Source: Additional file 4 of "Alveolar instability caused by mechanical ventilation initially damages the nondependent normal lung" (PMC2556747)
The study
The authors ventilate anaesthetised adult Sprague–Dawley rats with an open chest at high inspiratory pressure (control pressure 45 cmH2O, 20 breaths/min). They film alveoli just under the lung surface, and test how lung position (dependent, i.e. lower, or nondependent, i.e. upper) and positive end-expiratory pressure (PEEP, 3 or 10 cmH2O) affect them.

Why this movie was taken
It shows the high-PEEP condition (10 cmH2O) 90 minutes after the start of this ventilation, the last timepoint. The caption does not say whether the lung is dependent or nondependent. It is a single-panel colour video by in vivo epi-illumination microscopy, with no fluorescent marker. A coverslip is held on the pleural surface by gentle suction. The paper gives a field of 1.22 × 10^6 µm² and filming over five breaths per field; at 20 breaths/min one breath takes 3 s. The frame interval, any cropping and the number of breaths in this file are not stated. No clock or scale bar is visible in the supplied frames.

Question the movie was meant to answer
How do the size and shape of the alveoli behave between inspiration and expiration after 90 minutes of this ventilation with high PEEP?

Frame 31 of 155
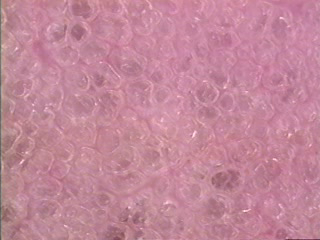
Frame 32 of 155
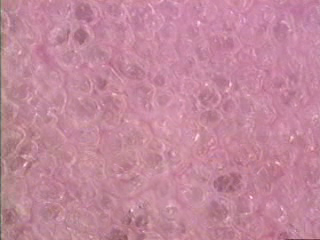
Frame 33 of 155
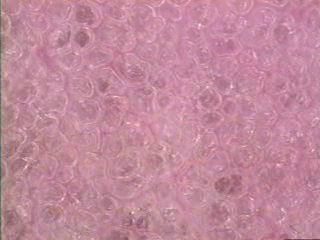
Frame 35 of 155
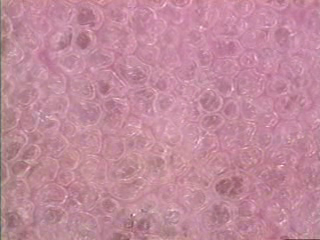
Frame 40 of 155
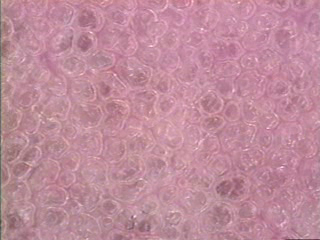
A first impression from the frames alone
The alveolar sheet draws together in the short, blanched phase and spreads again in the long phase. My notes measure about three percent less area in the short phase of both breaths, fully reversible in the first and almost reversed by the end of the second. If that phase is inspiration, as the blanching suggests, surface alveoli become smaller in projection while the lung fills. Expanding alveolar ducts could compress them, septa could fold or tilt, unequal regional filling could squeeze this patch, or the suction-held coverslip could restrain it. An inverted phase assignment or a small magnification change would make it ordinary.

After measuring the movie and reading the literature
Lung-surface patch shrinks slightly during each inflation
In one over-ventilated rat lung held under a suction coverslip, the visible sheet of air sacs got about 3% smaller in area in both filmed breaths, during the phase that is very probably inflation, and spread out again afterwards; the cause is untested.

What cannot be tested here comes first: the file has no pressure trace, no unsucked lung, no depth and no coverslip rim. The contraction is measured; its cause is not.

When a lung fills, its surface should spread. In this rat lung, ventilated hard for 90 minutes with high PEEP and watched through a suction-held coverslip, the visible sheet does the reverse by a small amount, in 2 of 2 breaths of one field. One affine map per frame gives 3.0% less area in the first short phase and 3.2% in the second, recovering to -0.01% and about -0.2%. Between breaths, once settled, the fit wanders by hundredths of a percent; a synthetic 3% shrinkage is recovered as 2.99%, and optical flow gives 3.1%. All 54 tiles shrink in 29->45 and 100->134, and 94-98% with other references. Discs about one alveolus wide shrink by the same median, but more than a quarter do not shrink. Individual alveoli were not traced, so I claim contraction of the sheet, not of every alveolus.

Which phase is inspiration is inferred, strongly. In the movie of collapsing lung, with about the same period and paling, alveoli pop open in the short phase, which the authors' caption calls inspiration.

A change of optical scale is unlikely but not excluded: both plateaus are similarly sharp, the second breath strains about twice as much vertically as horizontally, and the patch stays displaced 8 pixels after its area has returned. The normal lung at low driving pressure shows no comparable strain. The dependent lung at low PEEP shows -2.2% in 3 of 3 breaths, but along one axis only, where tilt is possible. The collapsing lung could not be measured.

The authors' group data go against this sign: about 5-7% larger at inspiration by eye from Figure 3, from tracing some ten alveoli per field. They warn that suction may prevent normal pleural expansion, and their companion study measured suction altering alveolar size and tidal change. Suction was applied at end inspiration. The likeliest cause is the held patch being stretched as the lung recoils and relaxing as it refills. That is inference, and suction explains damping more easily than reversal.

Narrowing of surface alveoli by expanding ducts is not excluded. The nearest paper opened, a review, already describes paradoxical alveoli and warns about suction windows. What remains new is coherent inward strain of a whole held field, in one animal: a modest caution that 'stable' can hide a reversed sign.

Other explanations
1. Genuine paradoxical subpleural mechanics: ducts or deeper airspaces expand and compress the surface alveoli, or these deepen while narrowing (0.18). For: nearly all tiles shrink; paradoxical alveoli are described in print. Against: no depth data; group means have the opposite sign.
2. Unequal regional filling: a neighbouring region inflates more and squeezes this patch (0.12). For: sideways slide and uneven tiles and discs. Against: nearly uniform sign across tiles, no expanding part in view.
3. Optical scale change or tilt (0.1). For: breath 1 nearly isotropic; within the breath, area moves together with the slide; working distance unknown, so a small scale change with depth is not bounded. Against: breath 2 strains y about twice as much as x; plateaus about equally sharp (about 18 versus 19) with a 70 um depth of field; after breath 2 the patch stays displaced 8 px with area back; second-order residual small (R2 0.02-0.14). Tilt fits S3 better.
4. Inverted phase, so this is ordinary expiration (0.05). Against: S2 timing and colour.
5. Lens distortion from the slide: rejected; between-breath displacements of 4-8 px change area by only 0.1-0.2%.

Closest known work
NEAREST OPENED: PMC7145899 (passages), review. Same: defines 'paradoxical' alveoli that lose volume in inspiration (citing Mertens 2009, Tabuchi 2016), reports Namati 2008 (alveolar volume fell and number rose at end inspiration, isolated lungs), and warns that suction prevents adequate assessment of alveolar dynamics. Left as new: tidal in-plane strain of a whole suction-held field, here in one animal.
PMC2206429 (opened, passages): same group, rats, pressures and suction device. Same: suction alters size and damps tidal change; duct or out-of-plane change would be invisible. Differs: positive tidal change, no inspiratory contraction in passages read.
PMC10070844 (opened, passages): review; inverse ventilation and pendelluft in injured lung; differs likewise.
PMC11434049 (opened, passages): says coverslip views should be interpreted with caution; no projected shrinkage in passages read.
PMC3966245 (opened, passages): rabbit lung through intact pleura without suction; alveolar surface density rises with pressure, the opposite direction.
PMC4348649 (opened, passages): alveoli in intact mice; no match in passages read.
PMC2335337 and PMC3829543 (Namati) could not be opened.

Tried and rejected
Noise or tracking bias: rejected by nulls, synthetic scaling and a second method. Pure magnification: disfavoured, not excluded; breath 2 anisotropic and plateaus equally sharp. Lens distortion from sideways slide: too small. Effect confined to gaps between alveoli: disfavoured by the 28-px disc medians, but alveoli were not traced and more than a quarter of discs did not shrink. Strain in S2: attempted, not interpretable. Phase inversion: disfavoured by S2. Repeated or spliced frames: frames 1-2 are near-duplicates; none seen in the first breath's transitions (printed output ended at frame 121).

